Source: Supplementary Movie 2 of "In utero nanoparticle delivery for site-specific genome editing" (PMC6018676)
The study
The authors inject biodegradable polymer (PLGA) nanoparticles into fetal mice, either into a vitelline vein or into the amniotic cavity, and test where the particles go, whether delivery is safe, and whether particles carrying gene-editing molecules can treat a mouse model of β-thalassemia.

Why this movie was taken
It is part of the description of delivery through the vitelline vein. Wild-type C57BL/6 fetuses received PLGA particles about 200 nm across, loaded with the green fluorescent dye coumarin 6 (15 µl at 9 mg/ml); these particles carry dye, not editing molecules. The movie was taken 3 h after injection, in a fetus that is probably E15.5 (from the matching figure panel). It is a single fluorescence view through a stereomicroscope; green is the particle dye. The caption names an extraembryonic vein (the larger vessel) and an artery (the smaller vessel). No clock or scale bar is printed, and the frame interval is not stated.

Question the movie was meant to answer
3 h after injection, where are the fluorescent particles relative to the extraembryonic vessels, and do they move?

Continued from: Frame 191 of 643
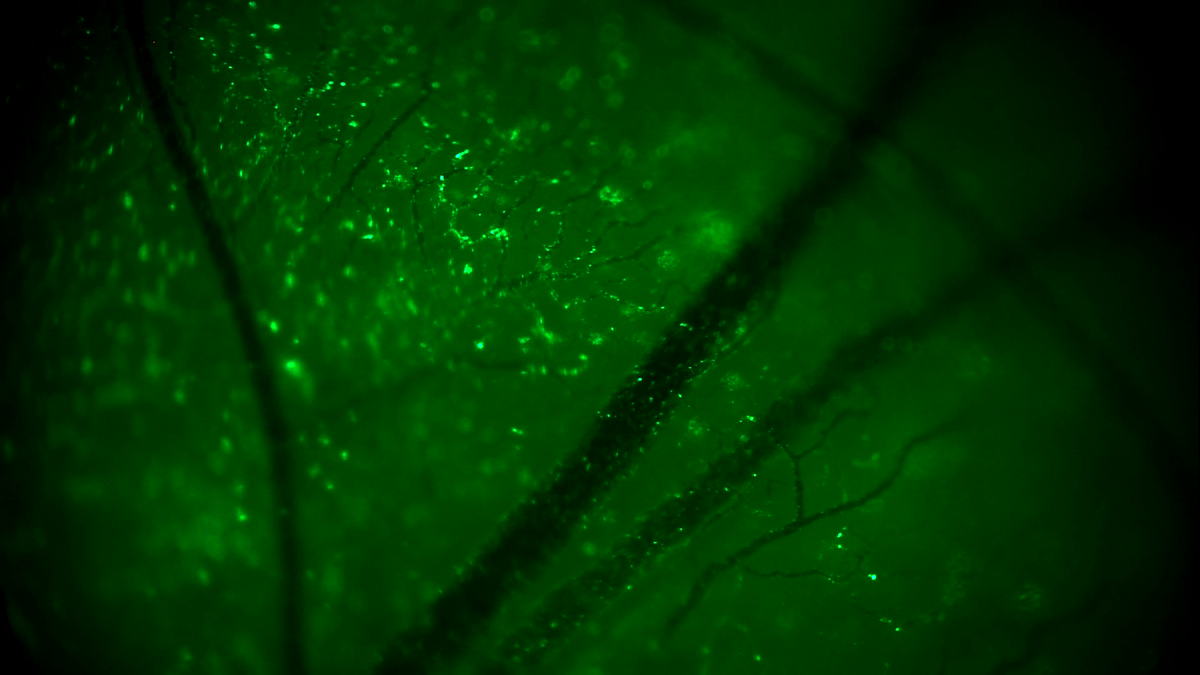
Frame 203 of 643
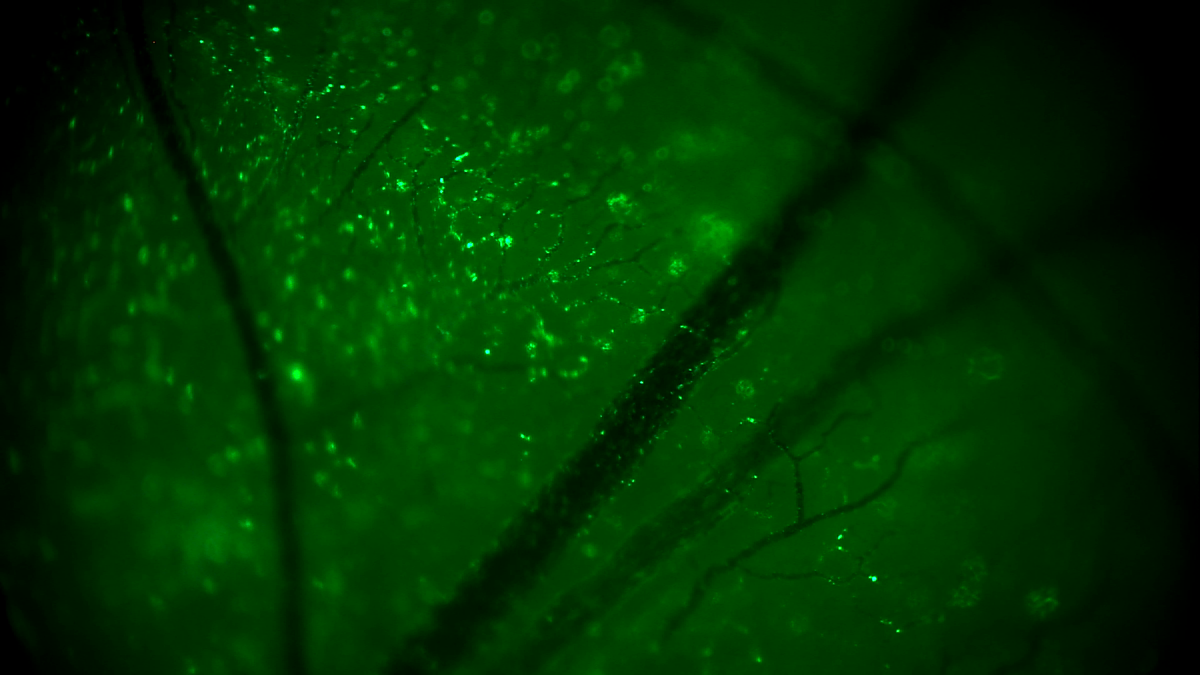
Arterial flow can be read again because the vessel bed comes nearly to rest while blood keeps moving. Through frame 195 the artery carries many compact coumarin 6 dots. By 197 they are replaced by faint lengthwise streaks, which persist to 203. A small tissue shift accompanies the change, but the granular clusters then hold their positions and stay resolved, so lateral motion cannot explain the continued blur. Flow has probably accelerated with a heartbeat, smearing cargo along the vessel axis as in the surges before the slide. The excursion has therefore not stopped arterial pulsing.

In the wider vessel, faint puncta rearrange without streaking, creeping the same way as before but more slowly. A larger loaded body flares near its edge at 195 alone. Flow this slow could hardly have carried it in and out so quickly, so it was probably an aggregate or a particle-bearing cell turning or passing through focus.

The granular clusters sharpen as they settle into focus, and the beaded branches keep their retained particles.

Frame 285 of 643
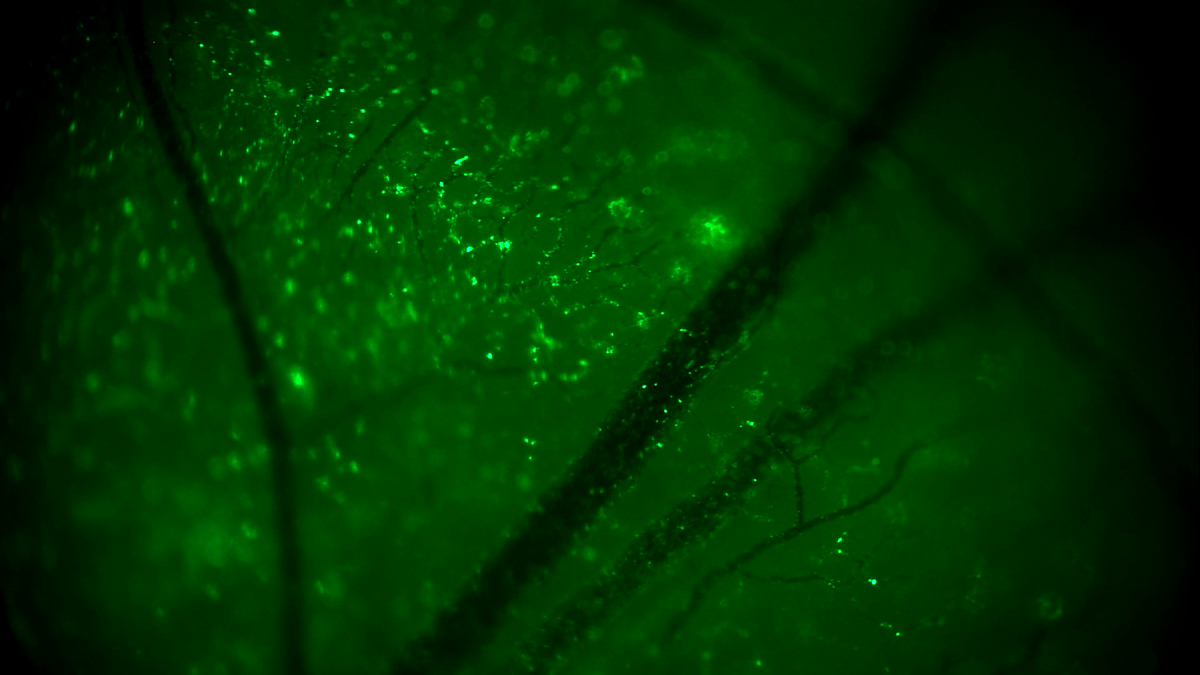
The fetal heart now drives a weaker, to-and-fro flow in the artery while the vessel bed is nearly at rest, giving the clearest view yet of the two circuits. Arterial coumarin 6 puncta creep forward, stop near frame 213, drift back and repeat, with further stops near 230, 257 and 283. The stops come about 17 to 27 frames apart, closer than the roughly 40 frames before the slide. Most puncta now stay trackable through the forward phase instead of smearing away, so peak flow has probably fallen. Forward and backward steps nearly cancel for these puncta, so the artery delivers little net flow here. A changed heartbeat or a vessel kinked or compressed by the displacement could explain this, and the movie does not decide between them.

The wider vessel's puncta keep drifting one way, slowly at first and more than twice as fast after about 260, never reversing. Rounded, hazy bodies in its farther stretch move along with this flow at 263–271 and are probably out-of-focus aggregates or loaded cells at another depth.

The glow beside this vessel resolves into a granular cluster, fitting the same large clump settling back into focus, while clusters beyond the artery fade, probably through slight tilting. The beaded branches show no clear washout.

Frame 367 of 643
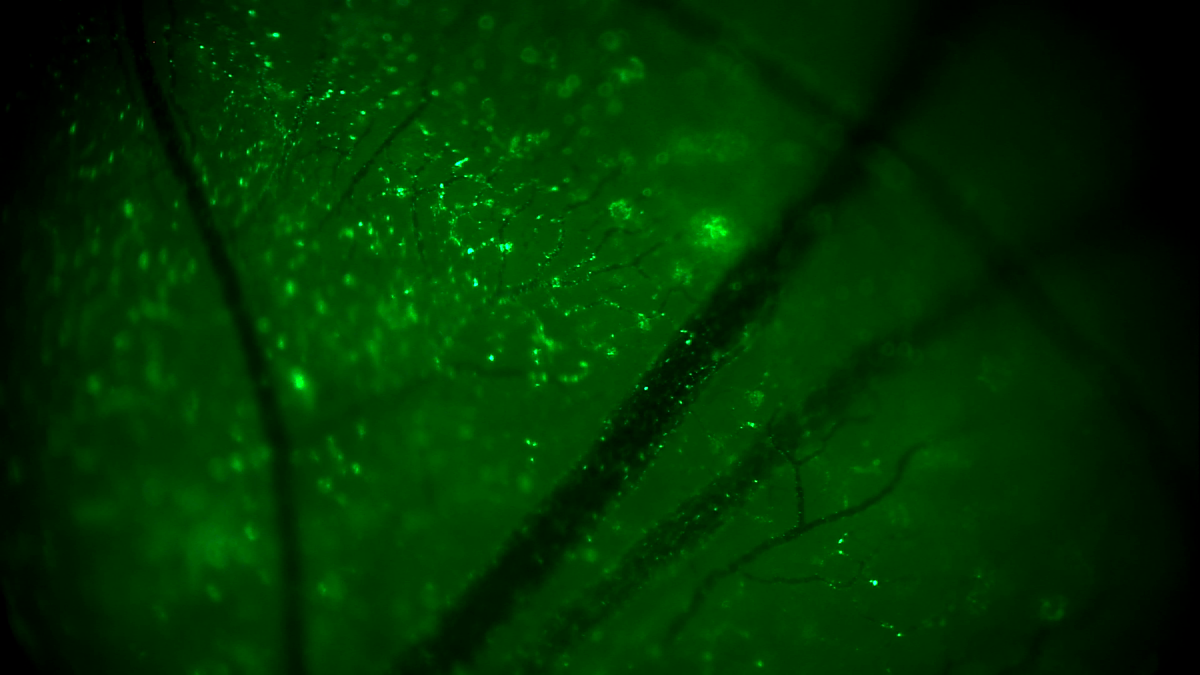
The fetal circulation holds its contrast between an oscillating artery and a one-way vein while the vessel bed stays almost still. Arterial coumarin 6 puncta drift backward at first, step briefly forward to about frame 302, and drift back again for nearly 20 frames. A stronger surge follows at about 321–333 and softens the puncta into lengthwise dashes. They stop as sharp dots near 335, and two more cycles bring them to frame 367, drifting back. Clusters beside the artery keep their places and stay resolved, so these are changes of flow, not tissue sliding. The uneven spacing suggests an irregular beat or beats of unequal strength, and the forward and backward phases still nearly cancel.

The wider vessel's puncta keep moving one way, opposite to the arterial surge. At 312 several stretch along its axis during a quicker spell, and the flow is slower again by 367, so venous return varies in speed. Brighter bodies near 299 and at its edge at 367 are probably passing aggregates or loaded cells.

A few bright puncta over this vessel and a fine row along its edge persist throughout, as do the beaded branches. Retained and circulating pools thus coexist, with no clear washout or depletion.

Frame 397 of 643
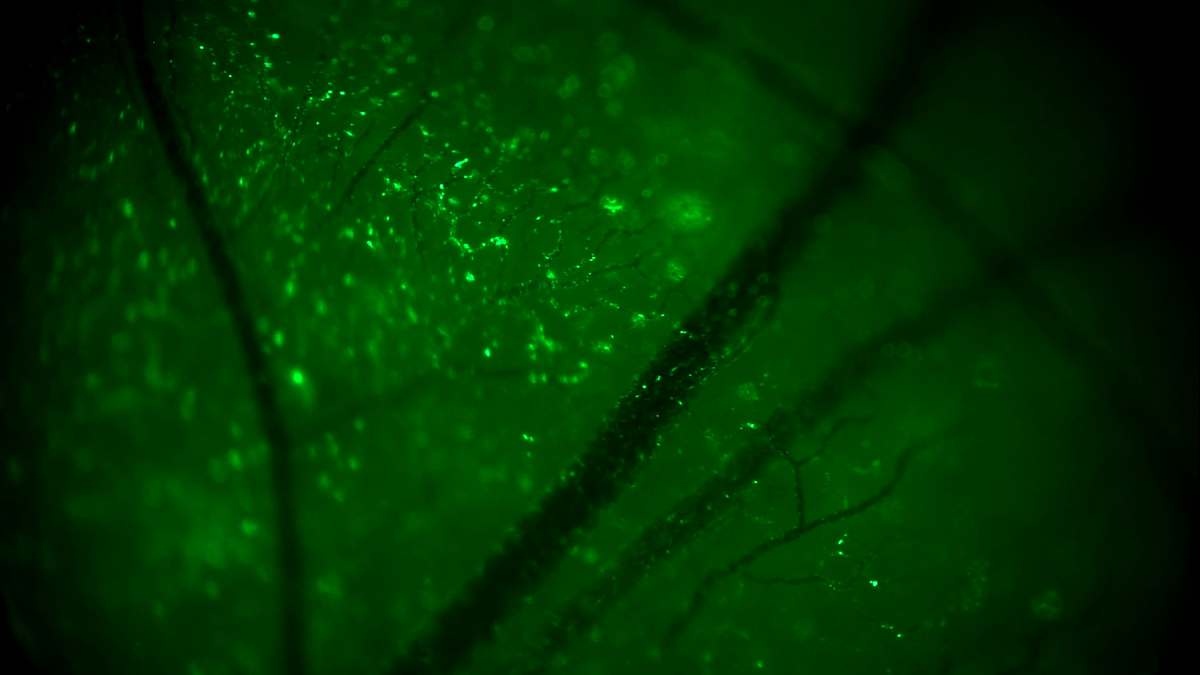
The vessel bed ends its long rest with another abrupt slide, after a further stretch in which only the blood was moving. Through frame 392 the loaded clusters hold still while coumarin 6 puncta in the wider vessel drift steadily one way, so this is circulating cargo, though slower than around frame 300. The artery meanwhile surges, stops near 378, drifts back and surges again from about 395. Hazy rings in the farther stretch of the wider vessel also change each time; they are probably out-of-focus puncta passing at another depth, so I no longer need the larger aggregates or loaded cells I suggested at frame 285.

By 397 the clusters beside this vessel have shifted away from it, far more than the vessel itself, while the beaded branches stay put. One ring tightens into a bright spot and the large clump swells and dims, much as at frame 163, so this is again probably motion through focus. Nearly 190 frames of stillness before this slide make regular maternal breathing less likely than a sporadic fetal or uterine movement. Both vessels still carry signal.

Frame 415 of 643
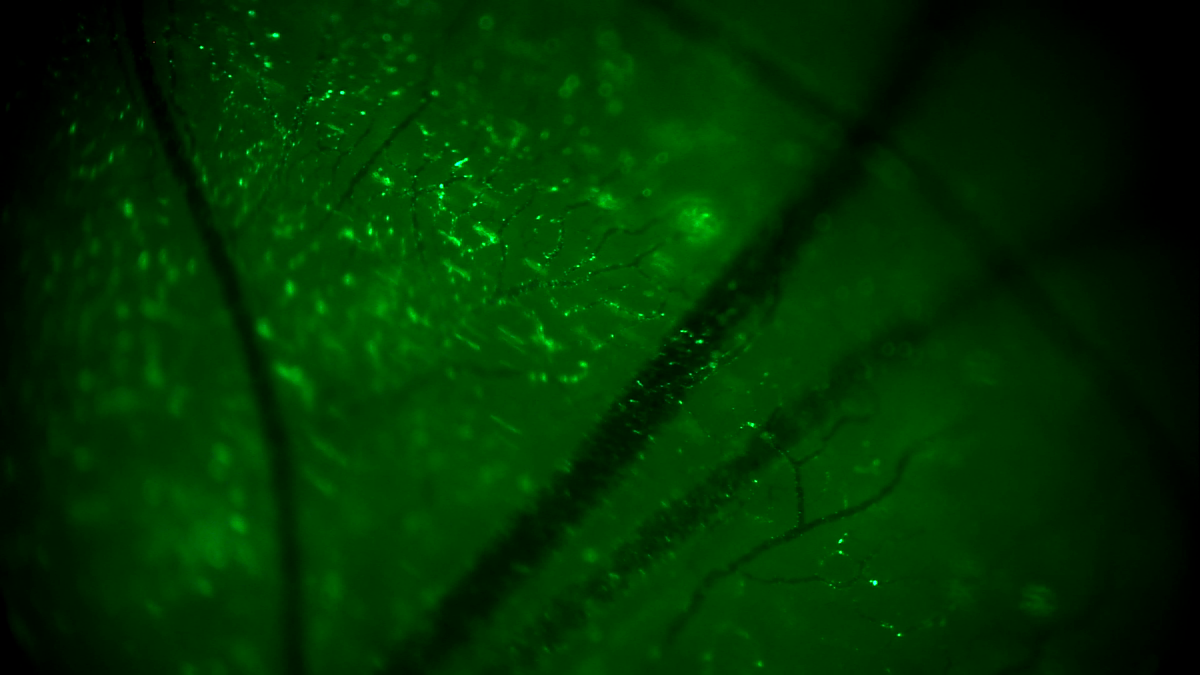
The underlying bed completes one small out-and-back excursion and is immediately pushed outward again. The diffuse loaded cluster beside the wider vessel moves farther away until about frame 403, nearly stops, reverses by 409 and comes most of the way back by 413, while the vessels themselves hardly move. By 415 both central vessels and neighbouring spots are sliding away from the artery side once more, and coumarin 6 puncta in the wider vessel draw into parallel dashes across its axis. Tissue and blood are moving together and quickly, so these dashes do not show flow.

Two pushes so close together after a long rest fit a burst of fetal movement or uterine contractions better than regular maternal breathing, though neither is proved. Several spots sharpen and brighten around 400–406 and soften again, and a cluster beyond the artery resolves and then fades, which a reversible focus change explains better than uptake.

The beaded branches and a branched clump near them stay put, so that clump probably also belongs to the upper layer. Between the pushes the artery surges and slows to another stop near 411 while the wider vessel's puncta drift in their usual direction, so circulation continues.

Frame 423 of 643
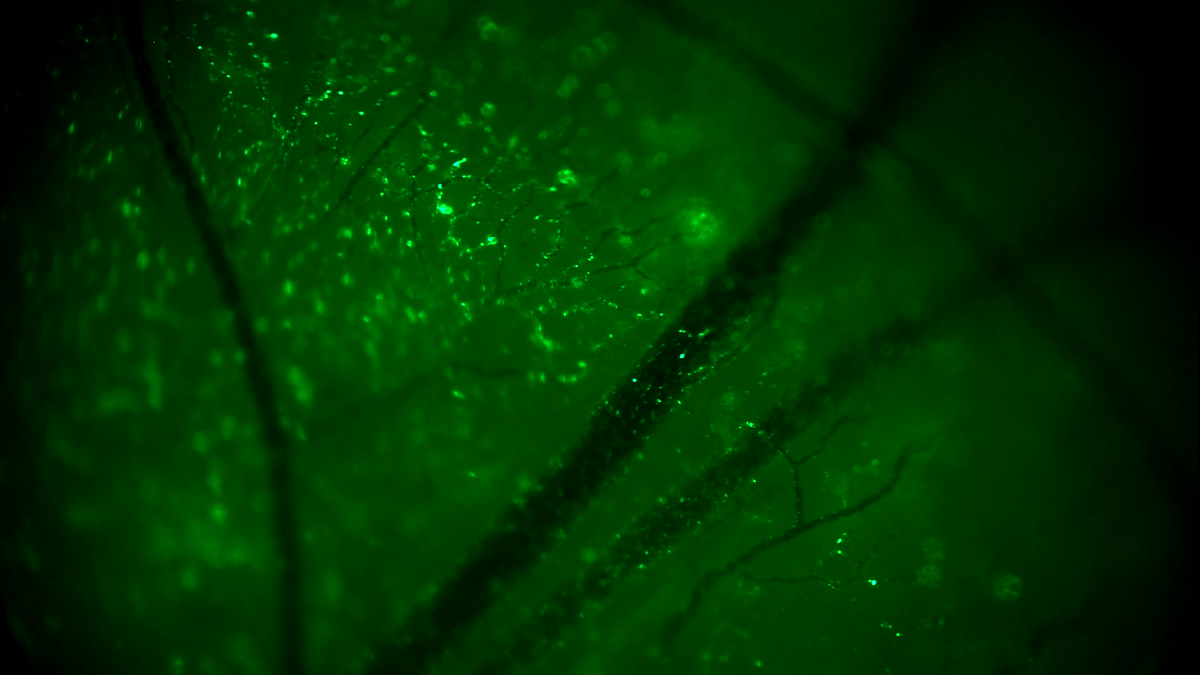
The second outward push of the vessel bed is running down. Loaded clusters beside the wider vessel make their largest step between frames 415 and 416, then creep the same way in smaller steps, and the long dashes shrink to dots. Both vessels now lie displaced toward the densely labelled membrane, as in the first large slide but less far, so the bed is again being held away from its resting place rather than relaxing.

As the bed slows, both central vessels show compact coumarin 6 puncta again, so the excursion has not cleared circulating cargo. Those in the wider vessel rearrange between 419 and 423, although residual drift still contributes. A bright body within it can be followed from about 419 along the vessel in the venous direction, so it is probably an aggregate or loaded cell carried by the blood. One bright punctum over this vessel stays put, so it probably lies in the covering layer.

One smeared cluster contracts into an intense spot as it slides beneath a beaded branch; refocusing and overlap explain this better than uptake. The large glow beside the vessel hardly moves while its smaller neighbours do, so it may combine signal from several depths, making it a poor tracker of the bed.

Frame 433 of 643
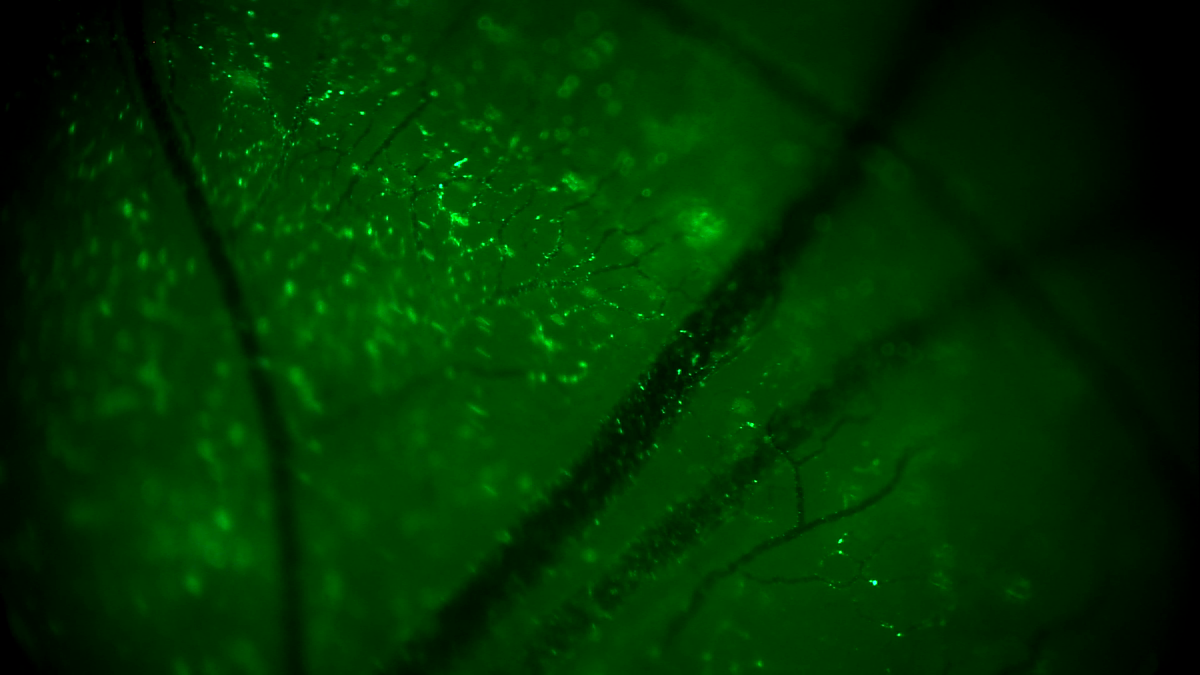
The vessel bed is held briefly at the end of its outward push and then starts to recoil. Loaded clusters creep slightly until frame 425 and hold still to 428, while coumarin 6 puncta in both central vessels stay compact and keep rearranging, so circulation has survived the excursion. By 431 the bed moves from the wider vessel toward the artery, back the way it came, and by 433 faster motion draws puncta and neighbouring loaded spots into parallel dashes. These again report tissue displacement, not flow. Push, hold and recoil repeat the shape of the first large excursion, fitting the same kind of event, probably a fetal movement or contraction.

The intense spot beneath the beaded branch dims and breaks into a looser group as it slides clear, supporting overlap and focus rather than uptake. Clusters beyond the artery fade together, probably through tilting, while the beaded branches stay put.

The bright body seen at 423 moves a little farther in the venous direction before the recoil blurs the view, so it is more likely slow cargo than material fixed to the wall.

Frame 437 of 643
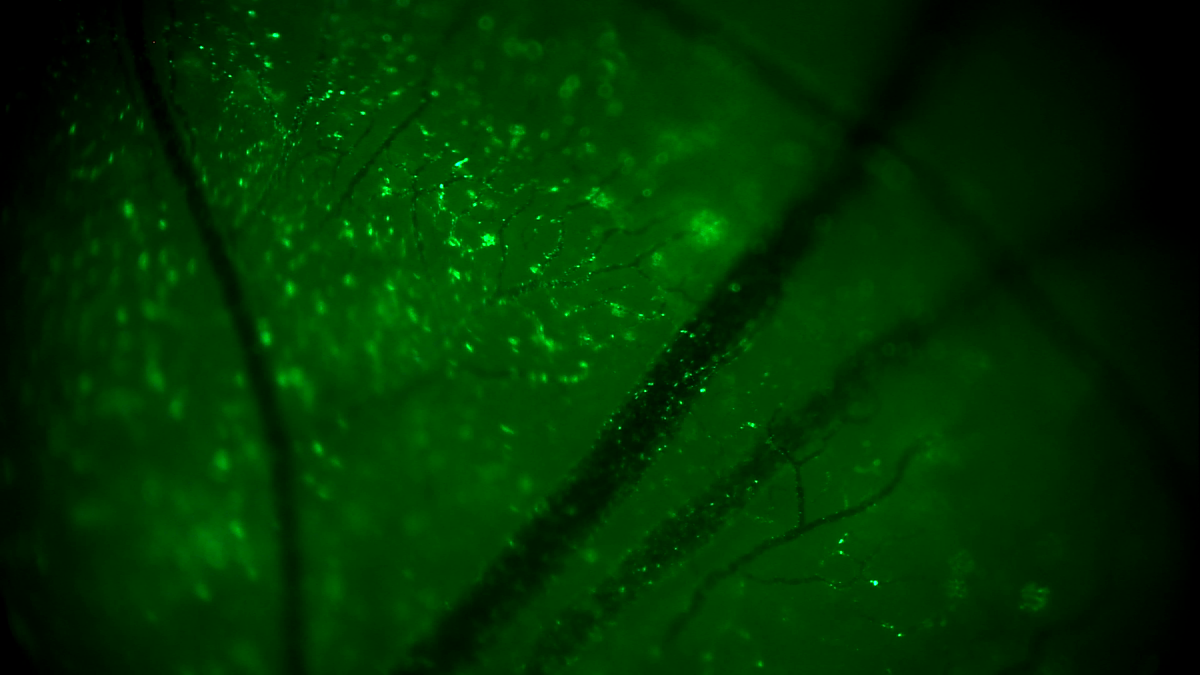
The underlying vessel bed completes most of its recoil toward the artery and comes nearly to rest. Loaded clusters beside the wider vessel speed up until frame 436, then barely move by 437, while their dashes contract into compact spots. The vessels are back near the place they held before the pushes, so this ends the second large excursion; a transient fetal or uterine movement remains the likeliest cause. The beaded branches again stay behind.

The group beneath the beaded branch slides clear and becomes a compact granular cluster. Motion blur therefore probably contributed to the looser look I described at frame 433; its retained cargo is not dispersing. A cluster beyond the artery also regains its granules, supporting reversible tilting through focus rather than loss of particles.

Both central vessels still hold many coumarin 6 puncta, now mostly compact because the tissue has slowed. A hazy ring over the wider vessel keeps its place from 436 to 437, so it could be slow-moving or retained signal at another depth. So short a rest adds nothing on flow direction.

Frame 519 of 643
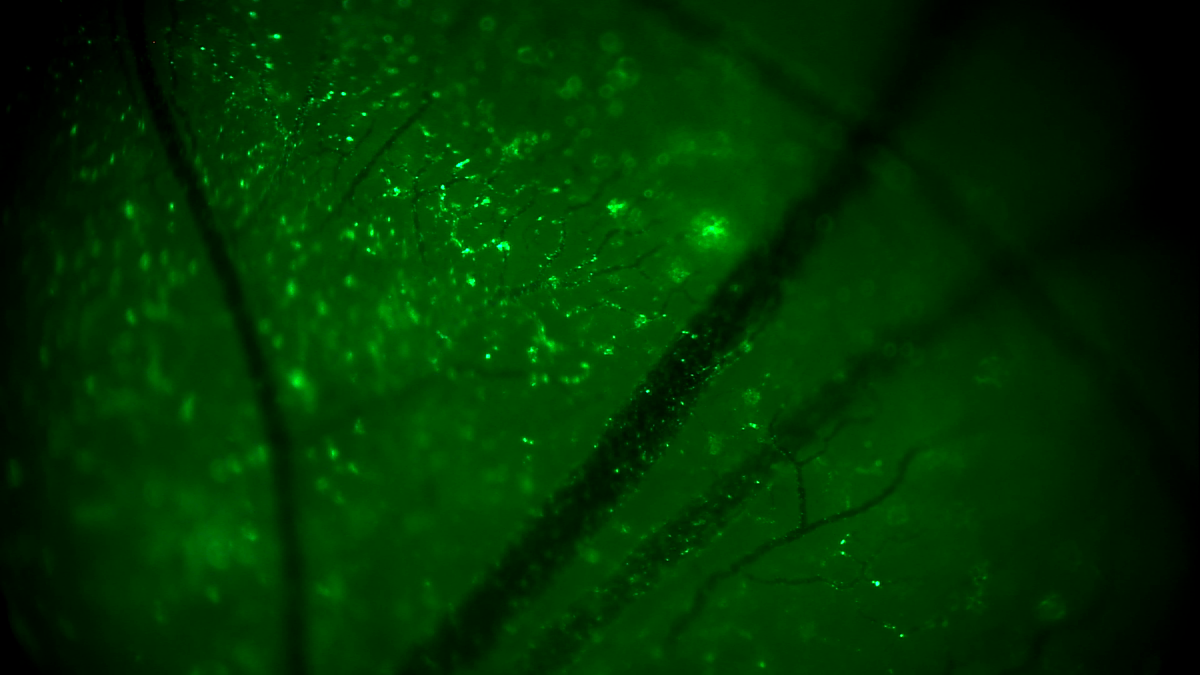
The vessel bed settles into another long rest, and the circulation is again plain. Loaded clusters beside the wider vessel creep a little farther toward the artery as the recoil finishes, by about frame 451, then hold nearly the same places to 519. Throughout that rest the wider vessel's coumarin 6 puncta drift one way, about twice as fast as just before the pushes, so venous return has picked up. The artery keeps its forward-and-back cycle, stopping near 451, 475 and 497, about 24 frames apart, with a drift back after each stop. Its forward steps now outweigh the backward ones, so arterial blood makes net progress again. The heart is therefore probably driving the membrane better than before the pushes, though whether its output or the path through the vessels has changed is unknown.

The large glow beside the wider vessel gradually gains a bright, branched core by 464 and keeps it, while a neighbouring granular cluster softens and others beyond the artery fade. These opposite changes fit slow tilting through focus as the tissue relaxes, rather than new uptake or particle loss.

Bead-like rows on the fine branches persist, so circulating and retained pools still coexist, with no clear clearance of either.

